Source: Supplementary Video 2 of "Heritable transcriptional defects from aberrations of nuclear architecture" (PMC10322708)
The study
The authors make human RPE-1 cells mis-segregate chromosomes so that some form a micronucleus (MN), film them, then collect the same cells and their relatives for single-cell RNA sequencing (Look-Seq2), to ask how being in a micronucleus affects a chromosome's transcription.

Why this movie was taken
It is one of two examples of the imaging part of Look-Seq2. Micronuclei were induced by nocodazole block and release, after TP53 siRNA. GFP-H2B marks chromatin; RFP-NLS is a nuclear import marker used to judge whether a nuclear envelope is intact. Panels, left to right: merge (GFP green, RFP red, overlap yellow to orange), GFP-H2B alone and RFP-NLS alone, the last two in inverted grey (dark = bright signal). Labels name the MN cell and its sister (generation 1), and later their progeny: daughters (of the MN cell) and nieces (of the sister). Widefield, 20x objective, normally one image every 15 min; printed clock 0 to 1620 min. Scale bar length not stated.

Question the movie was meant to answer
What happens to the micronucleus and its chromatin as this cell family is followed over time?

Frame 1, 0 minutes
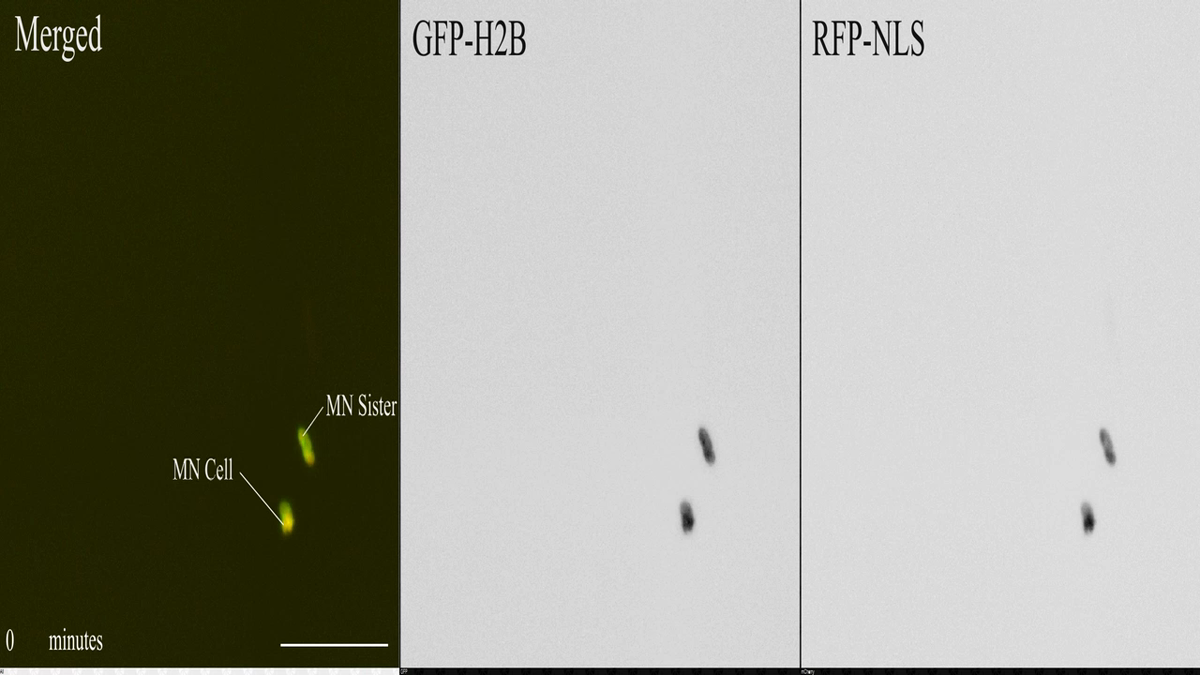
These two RPE-1 cells are sisters from one recent division, and both have already rebuilt import-competent nuclei. In each, RFP-NLS is concentrated over the GFP-H2B chromatin, so nuclear envelopes with working pores have largely re-formed. The small, dense, elongated nuclei and the short distance between them suggest early G1, before chromatin fully decondenses and nuclei expand.

Normally the spindle delivers each chromosome set as one mass, and a single envelope encloses it. Nocodazole removes microtubules; after washout, the spindle reassembles with faulty kinetochore attachments, so a chromosome can lag in anaphase and be wrapped separately as a micronucleus. TP53 knockdown is there to let such cells keep cycling rather than arrest. In other work, micronuclear envelopes are often poor in pores, import weakly and can rupture, which would show here as H2B-positive chromatin lacking RFP-NLS.

The labelled MN cell does not yet show a clearly separate micronucleus: its chromatin forms one compact body with the strongest H2B and RFP-NLS signal toward one end. The micronucleus may overlap the main nucleus or be too small to resolve at 20x. The experiment will follow whether it imports, ruptures or persists, and where its chromatin goes at the next mitosis.

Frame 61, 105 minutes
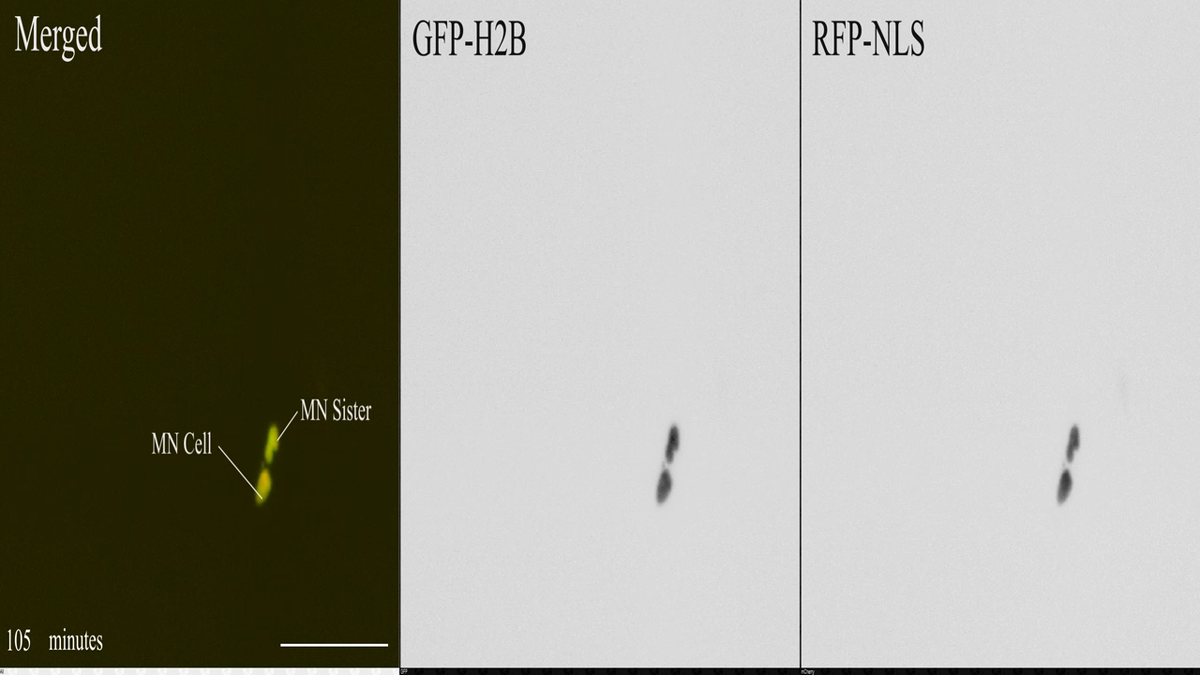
The micronucleus comes into view as an import-competent body. From about 75 minutes a small bud of chromatin stands beside the sister-facing end of the MN cell's nucleus, and it carries RFP-NLS as well as H2B. At 75–90 minutes its RFP-NLS relative to H2B is about the same as in the main nucleus, so the small body has an envelope that imports and holds the reporter. At 105 minutes it lies in the narrow gap between the sisters and its relative RFP-NLS is lower, about two thirds, although blur from both bright nuclei makes that drop uncertain. A bleb of the main nucleus would look much the same at this resolution.

Both main nuclei keep RFP-NLS over their H2B chromatin throughout, so neither shows a lasting rupture as the cells settle into G1. The MN cell's nucleus is now somewhat larger and more evenly labelled, which fits chromatin decondensing as imported protein helps the nucleus expand. It briefly became compact and bright at 30 minutes, but RFP-NLS stayed nuclear, so this was probably a rounded, thicker cell seen in widefield and not renewed mitosis.

The sisters also draw together until their nuclei lie almost end to end. Newly divided RPE-1 cells are motile as they respread, so migration is the likely cause. The sister's nucleus has become notched, perhaps lobed by imperfect segregation or bent by cytoskeletal forces.

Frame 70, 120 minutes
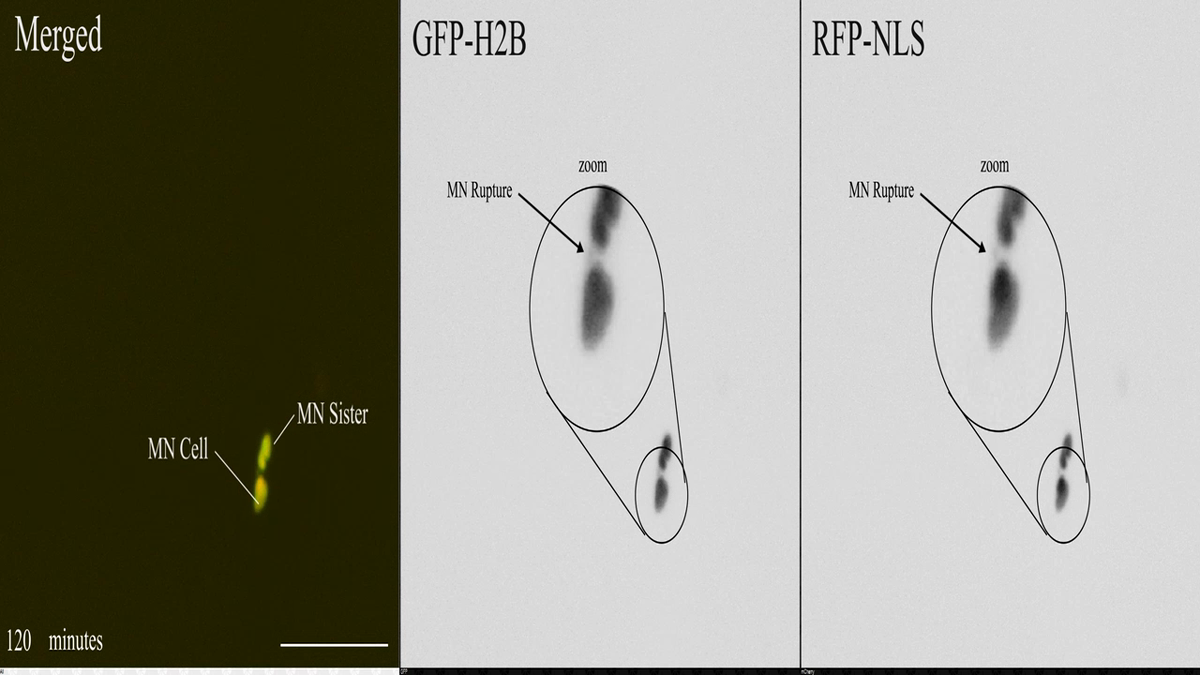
The micronucleus still holds some import marker, although the authors' rupture label now appears. The label points to the narrow gap between the sisters, where the small H2B body at the end of the MN cell's nucleus is matched by a faint RFP-NLS spot. Relative to H2B, that spot carries roughly two thirds to three quarters of what it had at 75–90 minutes, while the main nucleus shows no such fall. Partial loss or weakening import would explain this, and the drop may be what the authors are marking. Blur from both bright nuclei spills into the gap, so the size of the drop is uncertain, and it was already present at 105 minutes.

Complete rupture would leave chromatin with no retained reporter, and that is not yet the case here. In other work, micronuclear envelopes built with defects rupture often and irreversibly, exposing chromatin to cytoplasm (PMC8080619). Both main nuclei keep RFP-NLS, so any weakness is local to the micronucleus.

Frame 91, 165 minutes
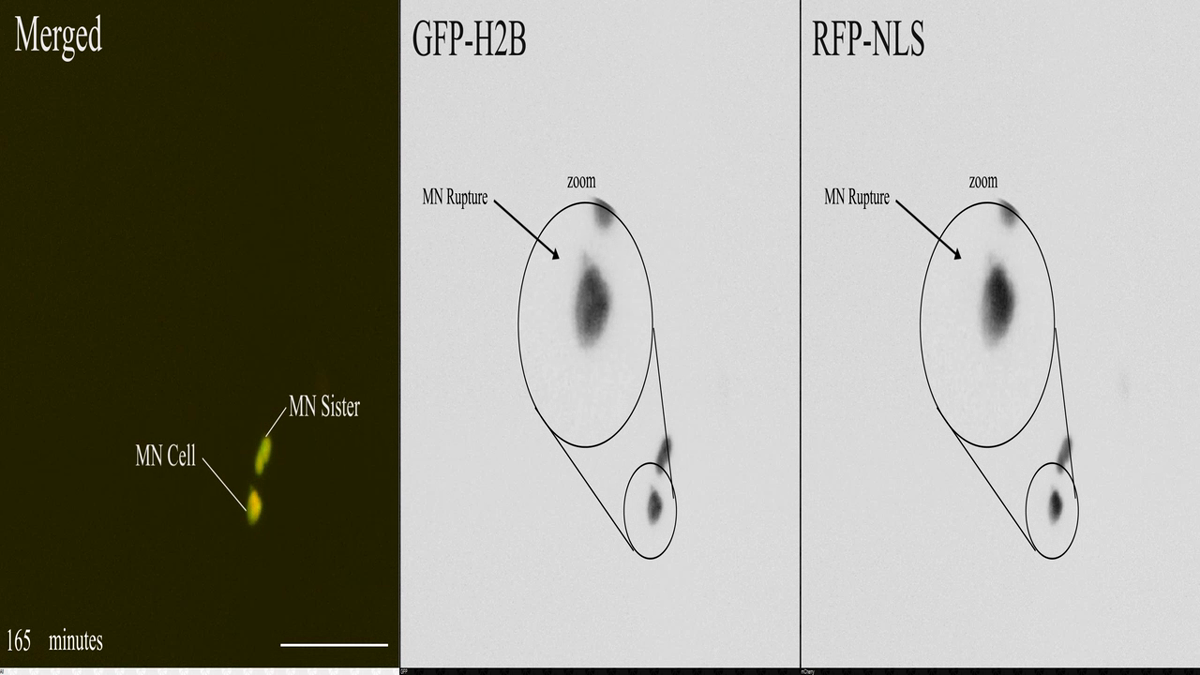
The micronucleus travels with the MN cell and keeps a weak store of import marker. As the sisters move apart, probably by migration, the small body stays at the end of the MN cell's nucleus facing the sister. This strengthens its assignment to the MN cell, because blur from the sister contributes less as the gap widens.

A faint RFP-NLS spot accompanies the H2B throughout these 45 minutes, at a roughly steady two thirds of its 75–90 minute level relative to H2B. The envelope therefore still retains reporter, despite the rupture label. A leaky envelope with some import, or a small envelope with few pores, would both give this. A small bleb of the main nucleus also remains possible, because it too would carry both markers.

The main nucleus stays sealed, and its stronger RFP-NLS could reflect continued import or a more compact nucleus seen in widefield. The sister's notch has largely smoothed out, which favours temporary bending over fixed lobes from faulty segregation.

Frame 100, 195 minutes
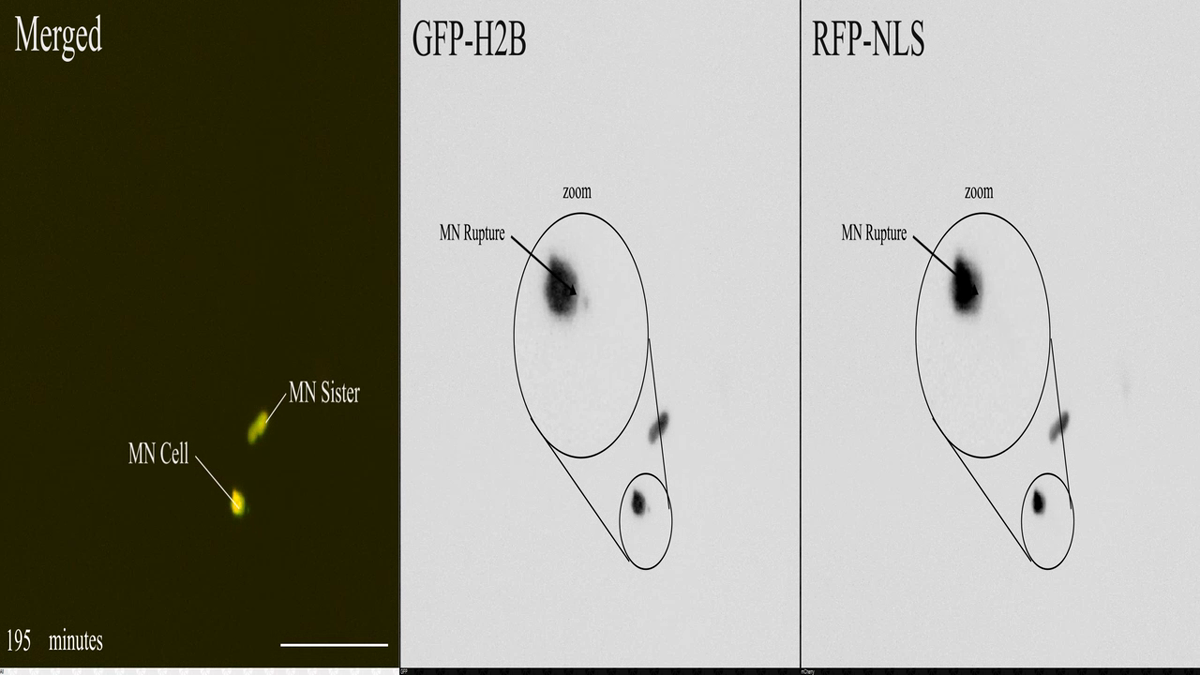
The micronucleus loses its import marker, which is the clearest sign of rupture. At 180 minutes the small body at the sister-facing tip still carries RFP-NLS with its H2B. One image later, at about 195 minutes, a small H2B spot of similar strength stands beside the MN cell's nucleus across a clear gap with no detectable RFP-NLS. Chromatin has stayed while the imported protein has gone, as expected when an envelope opens and soluble reporter diffuses out within one 15-minute interval.

The body changed place relative to the nucleus over the same interval, from its tip to its flank, so its identity is likely but not proved. The alternative is that a bleb bearing both markers drew back into the nucleus while a micronucleus ruptured earlier came into view.

The main nucleus was broad and pale at 180 minutes, then became compact and dense in both markers. RFP-NLS stays nuclear, so this is not mitosis; the cell probably retracted or rounded as it moved away from its sister, which may also have rotated the nucleus relative to the micronucleus. Whether that change of shape strained the micronuclear envelope is a guess. The sister's nucleus is notched again, while its envelope remains import-competent.

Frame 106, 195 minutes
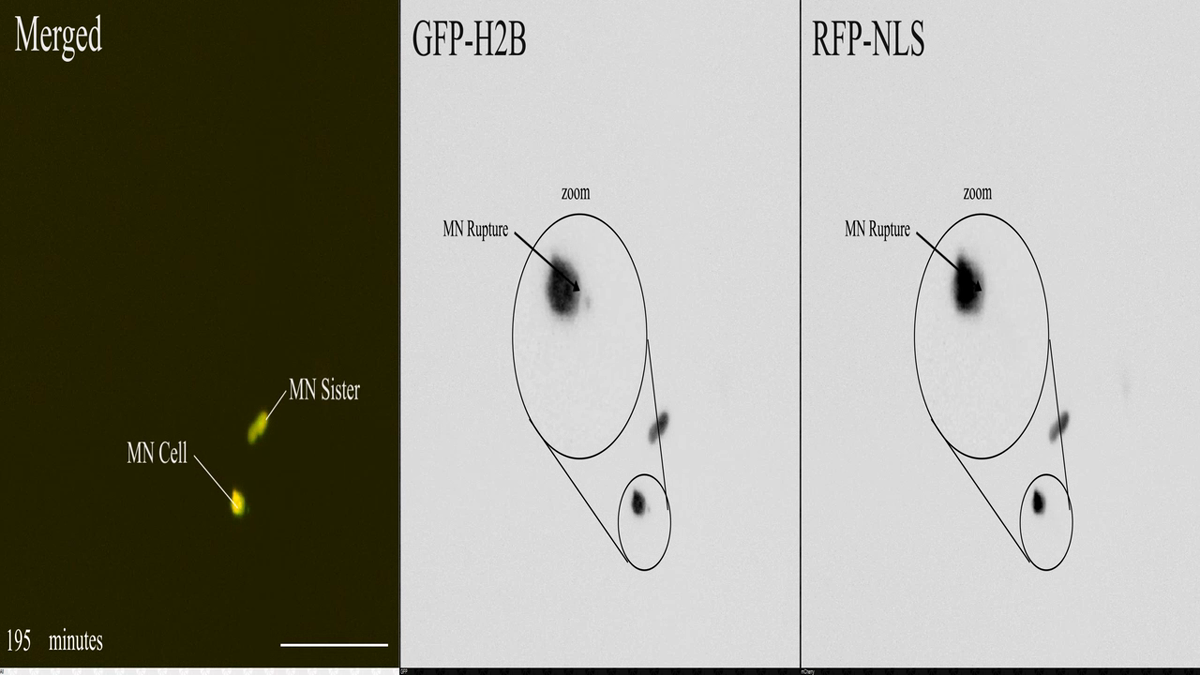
The system has not moved on: the clock still reads 195 minutes, and this is the same moment held on screen, with only the annotations shifting slightly. Both sisters and the micronucleus are therefore unchanged, and the repeated view cannot count as fresh evidence that the rupture lasts.

The held view supports the same reading as before. The small H2B-positive body sits beside the MN cell's main nucleus with no matching RFP-NLS spot, so its chromatin has not visibly dispersed even though it does not concentrate imported protein. Loss of the envelope barrier need not scatter chromatin, because the DNA remains packaged on histones. Whether the micronucleus stays without import can only be judged from later time points.

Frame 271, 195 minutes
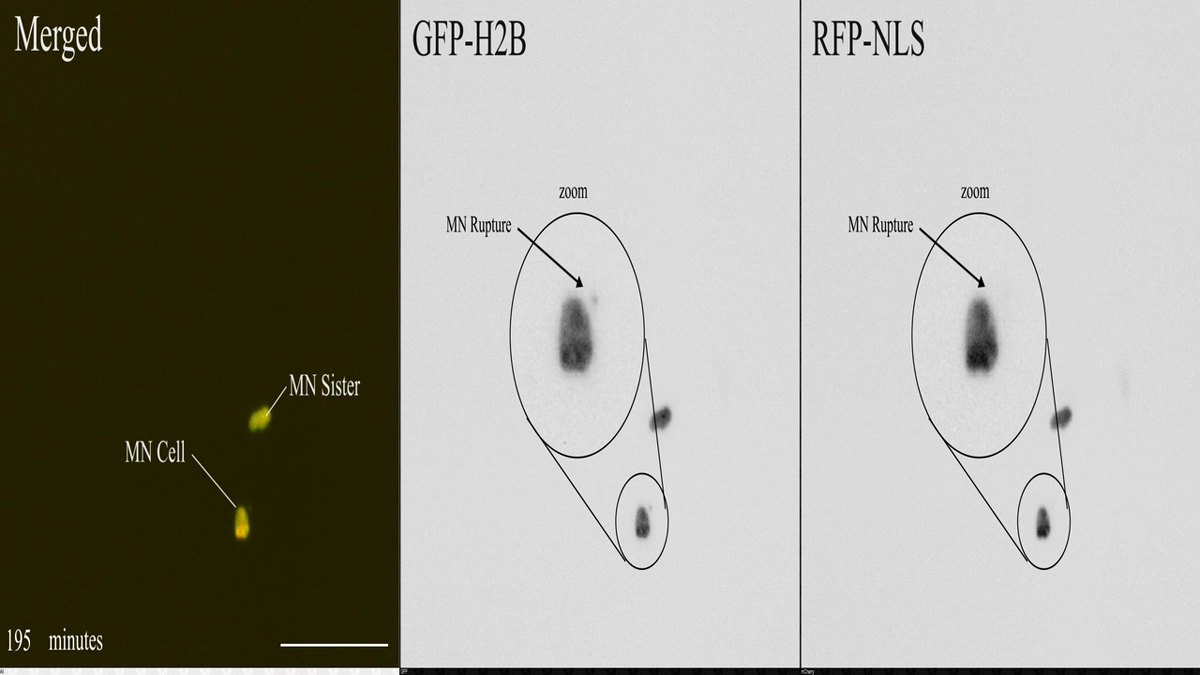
The micronucleus persists as a body physically separate from the main nucleus, and it still concentrates no RFP-NLS. The clock still reads 195 minutes, but both nuclei have changed shape and position, so this is a different image, probably the next time point with an unadvanced label. It is then held on screen, so it adds one observation only.

The MN cell's main nucleus has shifted away from the sister, while the small H2B spot has hardly moved and now lies beside the nucleus's tapered, sister-facing end. That independence argues against a bleb and fits a micronucleus free in the cytoplasm, with the nucleus probably repositioned as the cell migrates.

The main nucleus is longer and less dense in both markers, so its earlier compaction was transient, probably reversed by respreading. It retains RFP-NLS, with both markers stronger at the broad end, perhaps because the nucleus is thicker there. The sister's nucleus is rounder and also sealed. The absence of import fits continued rupture, although weak import could go undetected.

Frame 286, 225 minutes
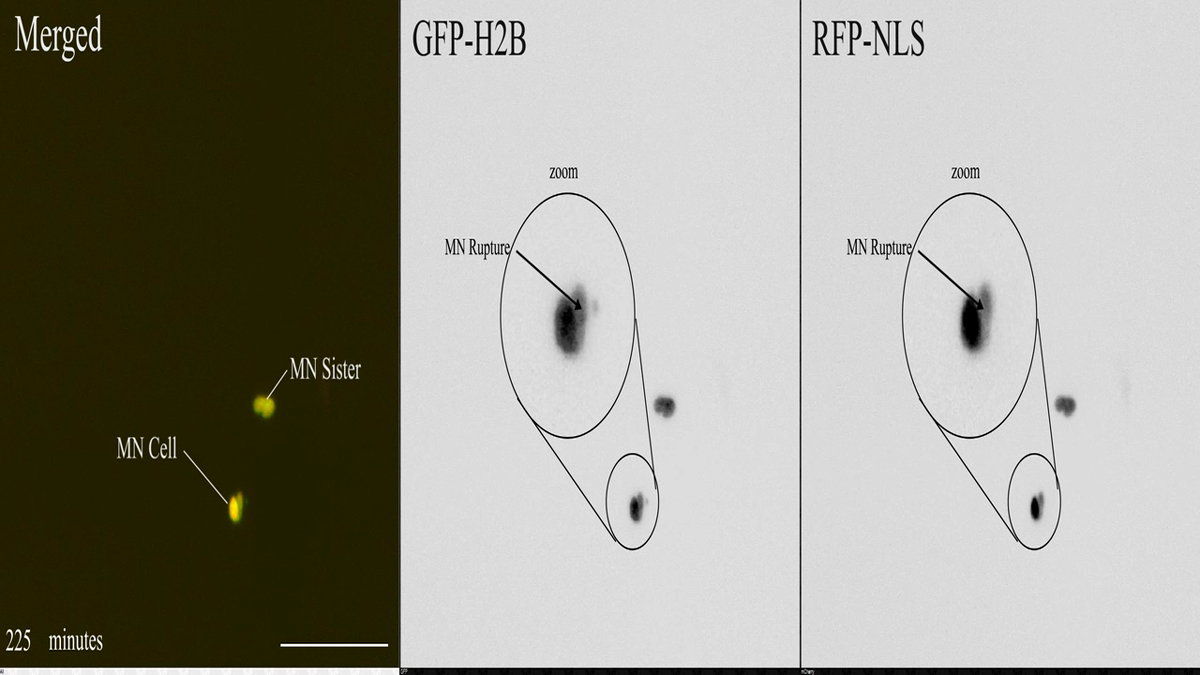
The MN cell's main nucleus has compacted again while staying sealed. Its main body is now narrow and dense, and RFP-NLS remains strongly concentrated there, so this is not mitotic envelope breakdown. Repeated compaction and relaxation most likely follows the cell's retraction and respreading as it migrates, which thickens the nucleus in widefield.

A fainter flap now lies along the main body's micronucleus-facing side and carries both H2B and RFP-NLS. It is probably a lobe or fold of the main nucleus. Freely diffusing RFP-NLS should even out within a continuous nucleus, so its weaker signal could simply mean thinner nucleus. A second, import-competent micronucleus pressed against it cannot be excluded.

The small H2B spot persists just beyond this flap without a matching RFP-NLS spot. The arrow tip overlaps the flap, but the outer spot better fits ruptured chromatin, which remains compact rather than dispersed. The sister's nucleus is notched again but import-competent, supporting reversible bending.

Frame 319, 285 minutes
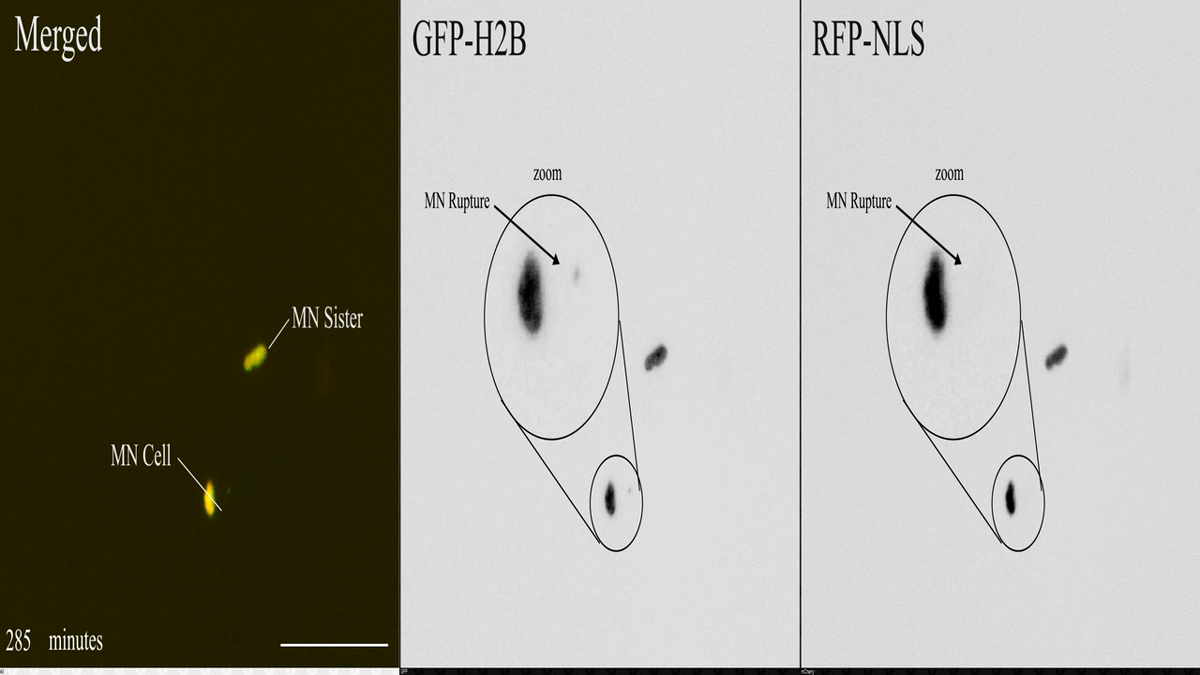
The micronucleus is now well clear of the main nucleus and still does not concentrate import marker, which makes lasting rupture the best reading so far. The gap opens by 240 minutes, narrows slightly and then widens again by about 270, when it becomes roughly four times the gap at 225 and holds. That leaves a small H2B spot free of the main nucleus's blur, with no matching RFP-NLS. The main nucleus probably moved or rotated as the cell migrated, while the micronucleus sat untethered in the cytoplasm. Weak import could still go undetected, but about 90 minutes after the reporter disappeared nothing suggests resealing. The chromatin also stays together as one faint spot, fitting a small amount of DNA, perhaps one chromosome or a fragment.

The side flap merges into a smooth, elongated main nucleus without leaving a separate body, so it was most likely a lobe or fold, and a second import-competent micronucleus now looks unlikely. Both main nuclei retain RFP-NLS; the sister's becomes slimmer and rotates. Neither shows mitotic envelope breakdown, so both cells remain in interphase.

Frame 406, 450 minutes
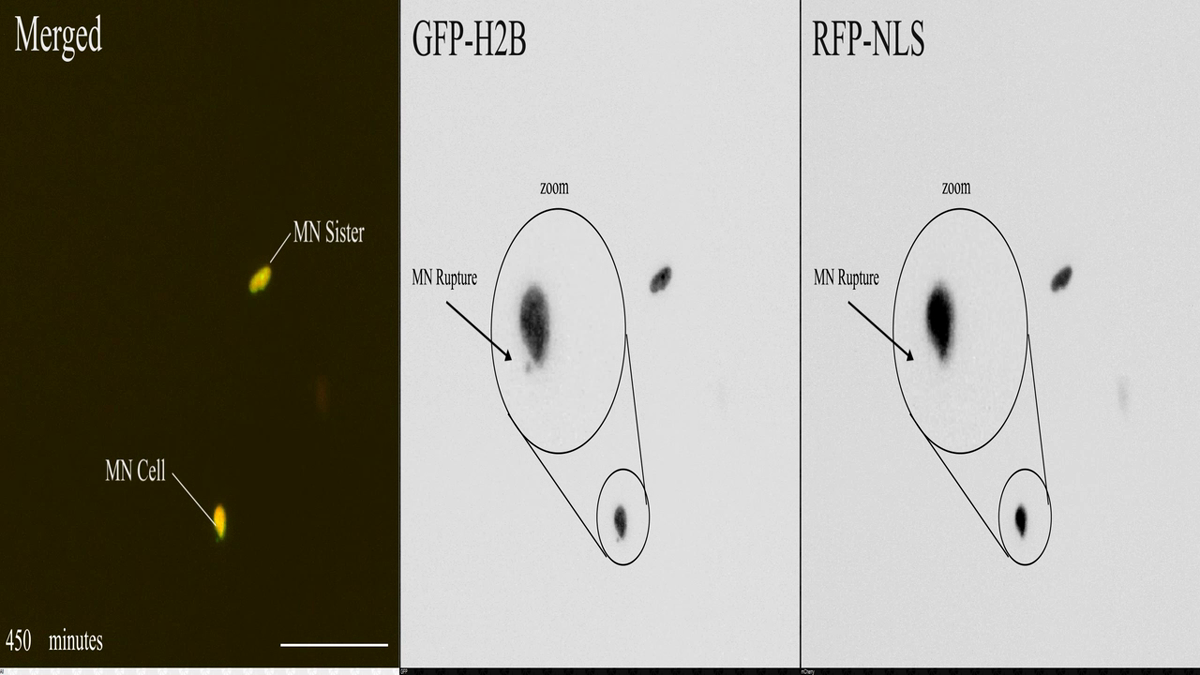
The ruptured micronucleus persists as a compact body and travels around the main nucleus. Its H2B spot lies beyond the tapered, sister-facing end at 315 minutes, beside the flank at 330, and beside the opposite end by 345; it then stays near that end, almost touching it around 420. The stepwise passage along the flank covers roughly half a turn in 30 minutes. The taper also switches ends, so nucleus and micronucleus may have turned together, as nuclei can in migrating cells. Independent movement around a reshaping nucleus is equally possible, because the nucleus carries no fixed landmark. The later closeness makes my "untethered" reading less certain.

No matching RFP-NLS spot appears, even when the micronucleus is clear of the nucleus at 345 minutes, so there is still no sign of restored import more than four hours after the reporter disappeared.

The main nucleus becomes broader and paler for H2B by 375 minutes, then narrows again. Its RFP-NLS rises relative to H2B, probably as reporter continues to be made and imported. The sister's nucleus stays sealed as that cell moves away, and both remain in interphase.

